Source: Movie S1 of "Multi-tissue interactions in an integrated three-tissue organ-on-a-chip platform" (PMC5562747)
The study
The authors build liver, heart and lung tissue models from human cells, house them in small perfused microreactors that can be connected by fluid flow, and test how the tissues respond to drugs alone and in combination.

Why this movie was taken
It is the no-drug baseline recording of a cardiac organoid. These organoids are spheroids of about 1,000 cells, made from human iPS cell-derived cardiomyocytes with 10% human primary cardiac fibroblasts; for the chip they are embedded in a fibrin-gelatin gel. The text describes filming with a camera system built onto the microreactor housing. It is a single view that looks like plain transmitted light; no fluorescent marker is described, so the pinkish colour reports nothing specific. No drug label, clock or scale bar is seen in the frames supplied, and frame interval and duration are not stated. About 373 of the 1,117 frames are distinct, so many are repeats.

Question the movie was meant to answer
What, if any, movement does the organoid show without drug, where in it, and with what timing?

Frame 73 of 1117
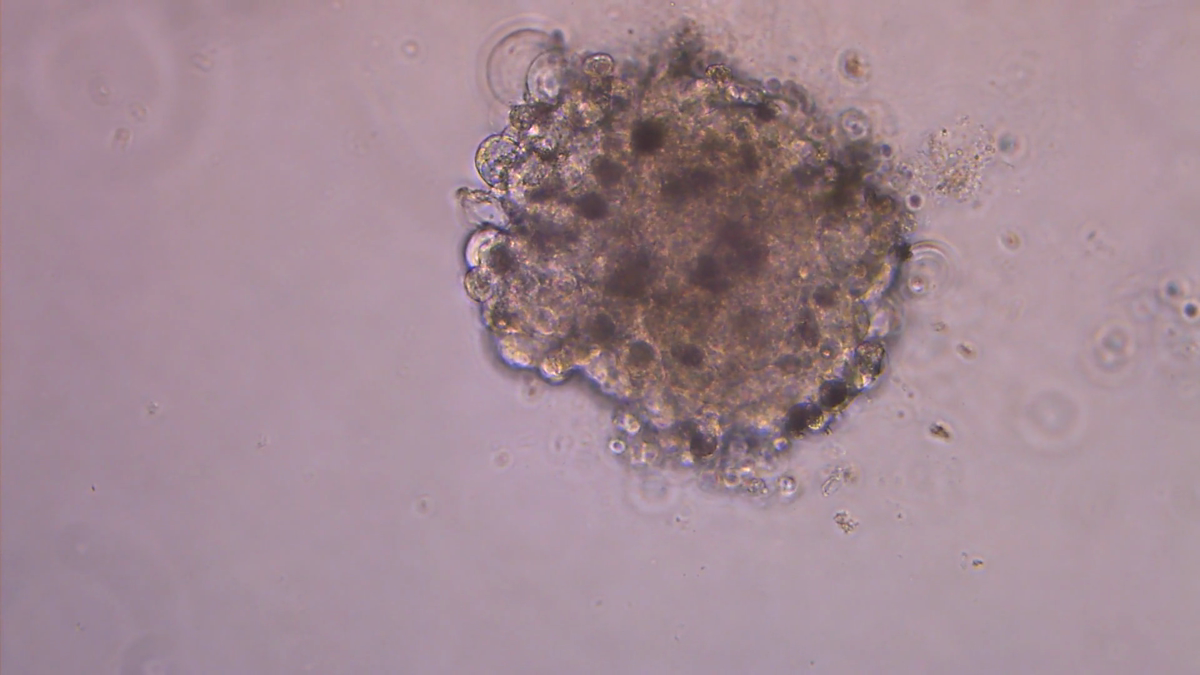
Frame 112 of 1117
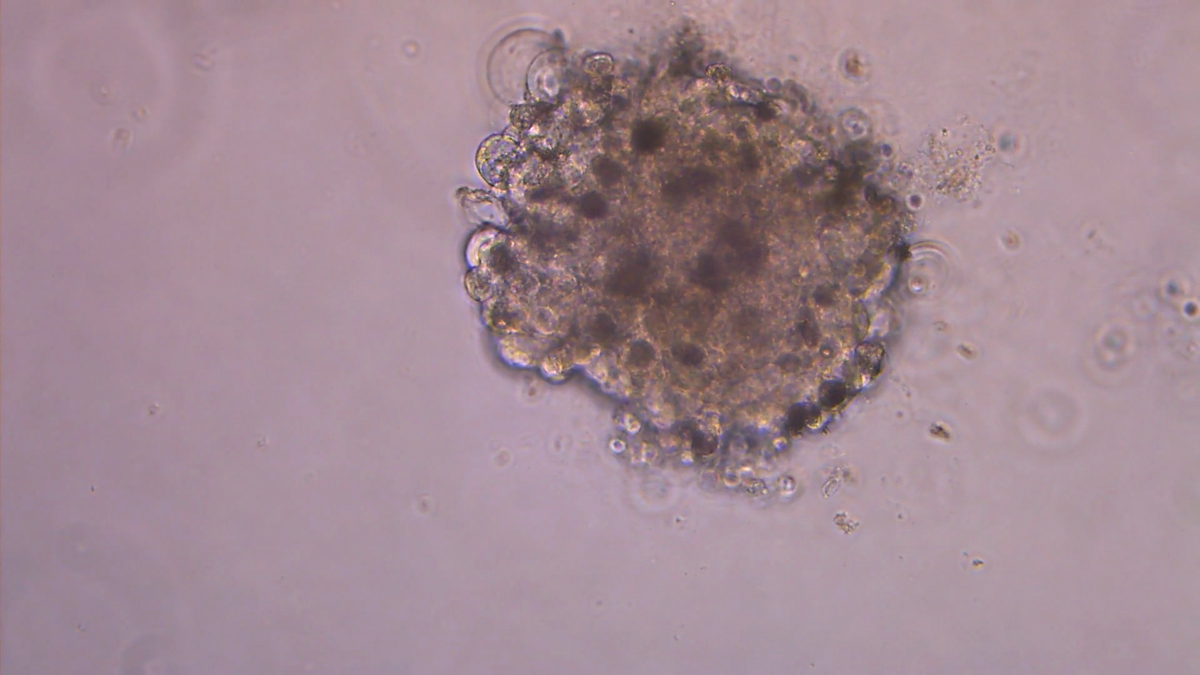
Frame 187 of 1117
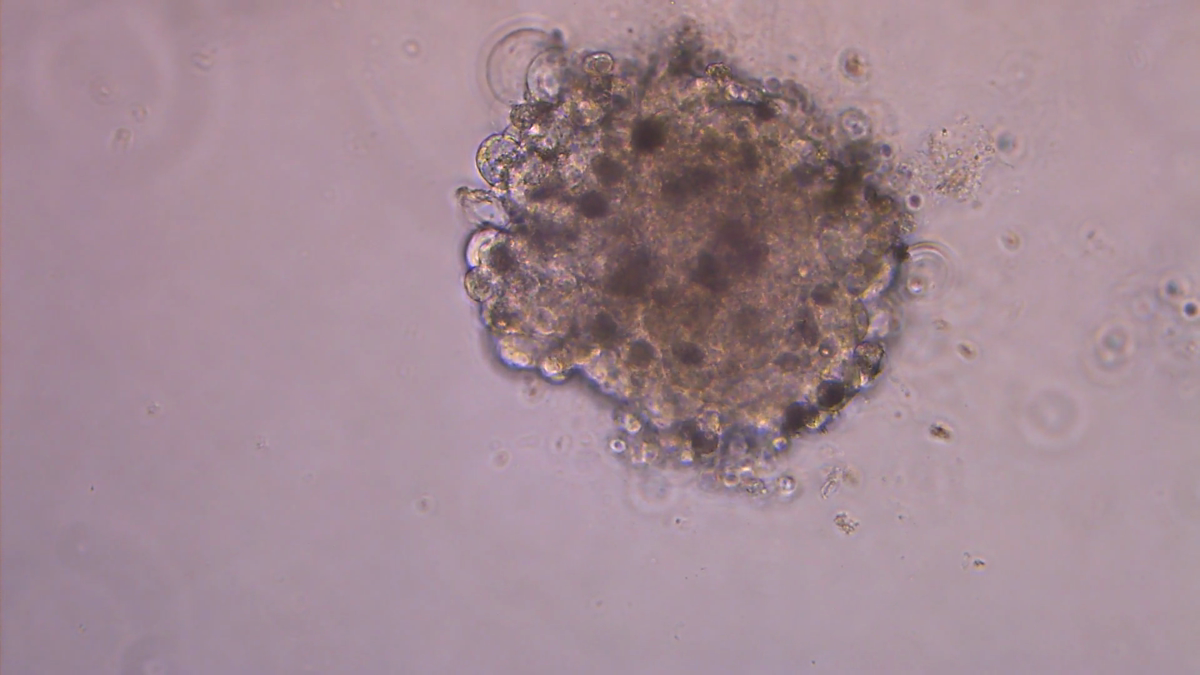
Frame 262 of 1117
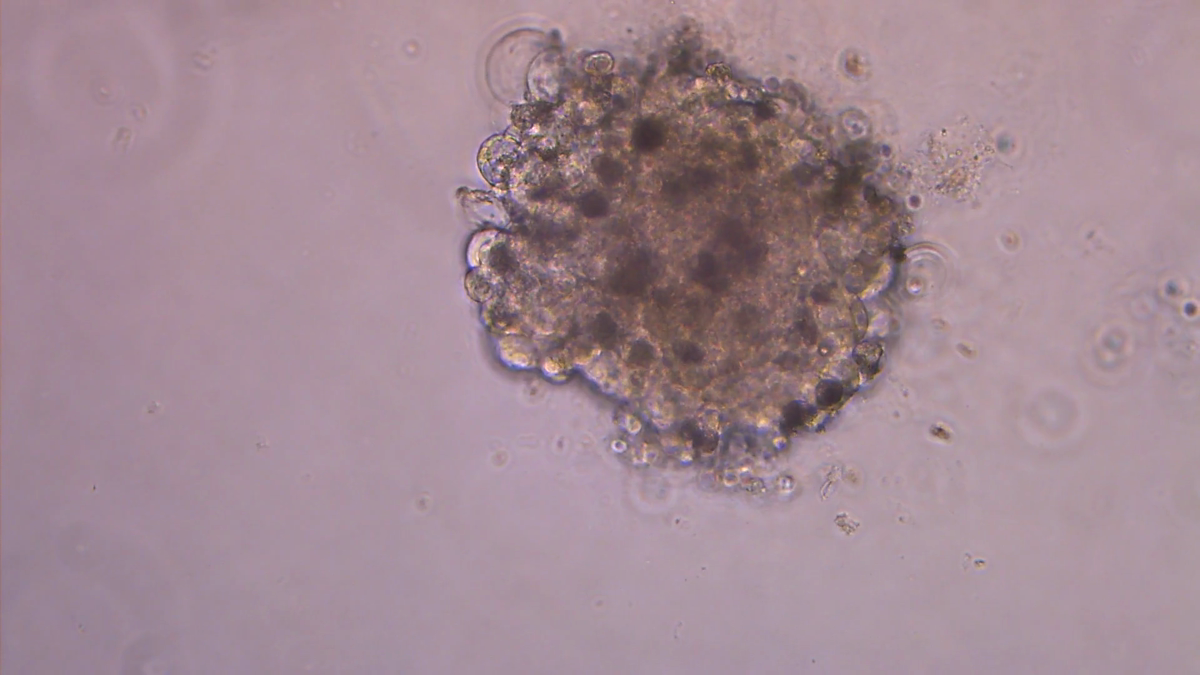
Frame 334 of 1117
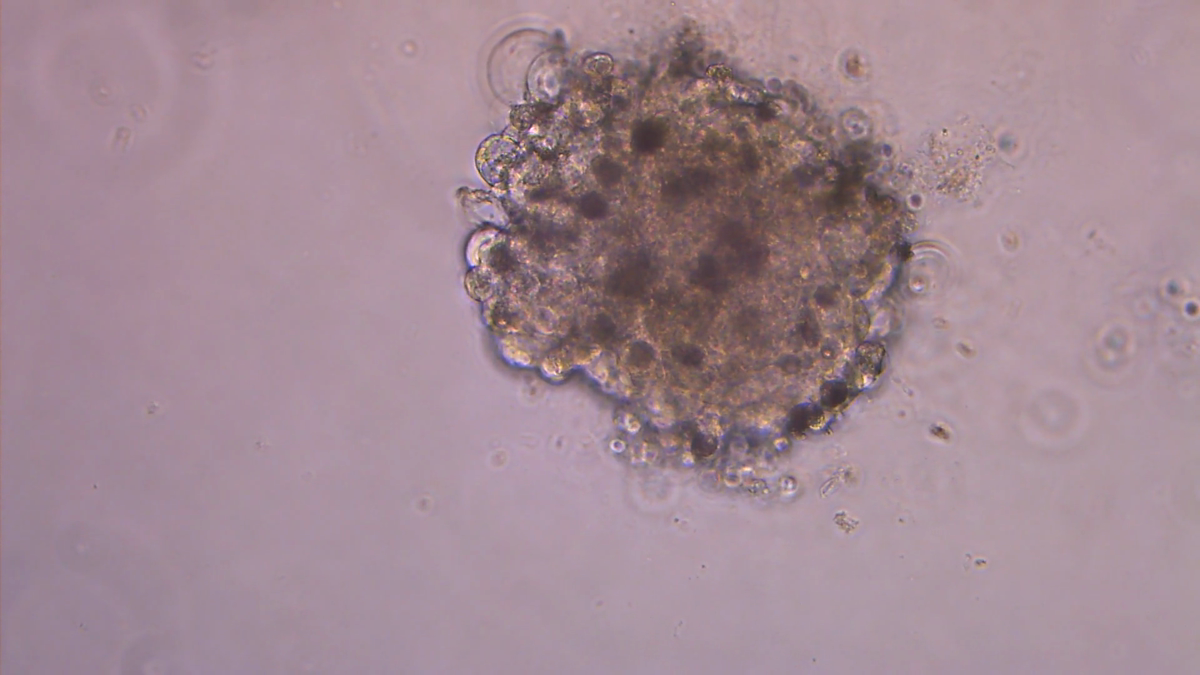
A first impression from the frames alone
Opposite margins move in nearly the same direction during each beat, so part of the stroke may be a net shift or roll of the tissue. Seen: with each beat the active rim goes in by about 2% of the organoid's width while the far blebbed margin goes out by about 1%, which is roughly the same direction in space. The middle of the core, lying between them, barely moves, and distant particles stay put. Inference: net shortening along that axis may be nearer 1% than 2%, with the rest being displacement, tilting or rolling of outer tissue against the gel. The rim's change in focus during the beat fits a roll. A still core argues against simple sliding of the whole mass, but the core image superimposes many depths and could hide opposite motions. The notes treat the outward bulge as a push from the far side; a one-sided anchor and roll is a different mechanism, and it would change how rim displacement is read in a drug test.

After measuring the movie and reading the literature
Heart organoid's opposite edges shift together each beat
In all 15 beats filmed, one edge of a lab-grown heart organoid moves in while part of the opposite edge moves out, so along that line the tissue shifts far more than it shortens, although it does shorten along another line and no rolling could be shown.

What cannot be tested comes first. One camera view, with no force, calcium or depth data, cannot separate tilting from shortening. The mechanism below is inference; the movements are measured.

The first reader saw one rim of this beating heart organoid go in while the far blebbed margin went out. That is real, in 15 of 15 beats. The right rim moves 10.7 px left and down, about 2.4% of the diameter; the lower-left margin moves 6.0 px, outward, about 1.3%. A distant particle moves 0.6 px. The two directions differ by about 35 degrees.

Does the rim stroke therefore overstate shortening? Along one line, yes: on the 30-210 degree axis both rims share a 2.9 px shift while their separation changes by 0.12%, shift exceeding shortening in 15 of 15 beats. On the 150-330 degree axis the reverse holds: 1.2% shortening, and shift exceeds it in 0 of 15. Projected area falls 0.5-0.9% by outline and 0.7-1.0% by boundary flux, the outward bulge returning about half of the inward stroke. The reader's own refutation, a fall as large as the rim alone predicts, is thus not met.

I favour off-centre contraction that begins at the lower right. The upper-left bleb follows 2.3 kept frames later in 15 of 15 beats, and the authors' moving-pixel film also lights right before left. A supplementary stain of another organoid shows a contractile protein on one rim only. Evidence goes the other way too: pure translation fits the field better than area or shear alone, no simple model explains half of it, and texture sharpness changes in places. In this organoid rotation in the plane is about 0.1 degree and the core moves less than the rim, which does not favour a roll but does not exclude one.

The paper's three drug films widen and complicate this. The outline shifts in 12 of 12, 11 of 11 and 13 of 13 beats, almost rigidly in S4, over a still background. But projected area rises by 1.1-2.8% in all 36, opposite to the baseline film. Edge sharpness is nearly unchanged, so simple defocus is unlikely; tilt or contraction along the viewing axis remain. In S3 interior features move further than the outline, as a roll would give.

The paper counts moving pixels for beat rate; figures and supplements opened report no direction, strain or shift. The nearest paper opened shows one-sided beat propagation in the same kind of organoid. New here is only the measured split in one baseline organoid. Beat rate is unaffected.

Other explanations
1. Net displacement of the mass in the gel: about 25% as main cause; as a component it is measured. For: 30-210 chord 15 of 15; best single-term fit; S4 nearly rigid, 11 of 11. Against: 150-330 chord 0 of 15; upper-left bleb moves +x against the shift 15 of 15; core moves less than rim.
2. One-sided anchor with roll or tilt (first reader's mechanism): about 20%. For: common shift; area falls less than the inward stroke alone would give, so the reader's stated refutation is not met; in S3 and S5 the affine rotation is 0.7 and -1.0 deg (poor fits, R2 0.31 and 0.49), and S3 interior features move up to 4.8 px while its outline centroid moves 0.9, a pattern a roll would give. Against, in S1: in-plane rotation about 0.1 deg (insensitive to tilt), core moves less than rim, sharpness change patchy (-0.10 to +0.10) with no opposite sign on opposite sides. Not excluded.
3. Apparent motion from defocus: about 5%. S1 sharpness does change beyond its null, up to -0.21 in inner left sectors, so some vectors may be focus-driven. Halo patches were not relied on. For S3-S5 outline-edge gradient changes by 0.3, 0.0, 0.9% (SD 0.8-0.9), so defocus does not readily explain the area rise.
4. Camera shake or tracking error: below 1%; far particle 0.6 px, null 0.16 px, S3-S5 backgrounds 0.00-0.06 px.
5. Symmetric shortening about the centre: rejected (R2 0.09; outward margin 15 of 15).

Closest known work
Nearest opened: PMC5618030 (passages), same kind of organoid in fibrin and the same moving-pixel method, showing a beat starting at one side and culminating at the other. Same: one-sided, sequential motion. Left as new: signed displacement, the outward opposite margin, and the split into shift and shortening.
PMC10964252 PIV-MyoMonitor (passages): motion-vector maps of cardiac organoids; says edge-only measures may mislead in organoids. No split into shift, rotation and strain in the passages read.
PMC6895104 AR-DIC (passages): tensile and compressive strain maps of beating cardiomyocyte tissue with a driving contraction centre. Same principle, other tissue geometry.
PMC12079401 (opened, search words found nothing). PMC9579492 (systolic stretch in pig heart) and PMC5805275 (MUSCLEMOTION): search openings only, not opened. Ten searches were not all used; absence from print is not shown.

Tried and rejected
- Opposite-sign sharpness change as a sign of roll: not found.
- In-plane rotation in S1: about 0.1 deg. In S3 and S5 about 0.7 and -1.0 deg, but in poor fits.
- S1 area fall as a general property: failed, 0 of 3 movies.
- Core-only area strain of -3.1%: not relied on, since core tracks are biphasic and depths superimpose; if real it would mean more contraction than the outline shows.
- Affine area for S3 and S5 (+2.4, +4.3%): replaced by outline area.
- Outline threshold 16: noisy.
- S4 background check first failed by an indexing fault, redone.
- Checks crashed. S5 after kept frame 365 excluded for an abrupt intensity change.
- Correction to my first report: the shift in S5 is variable but present in 13 of 13 beats.

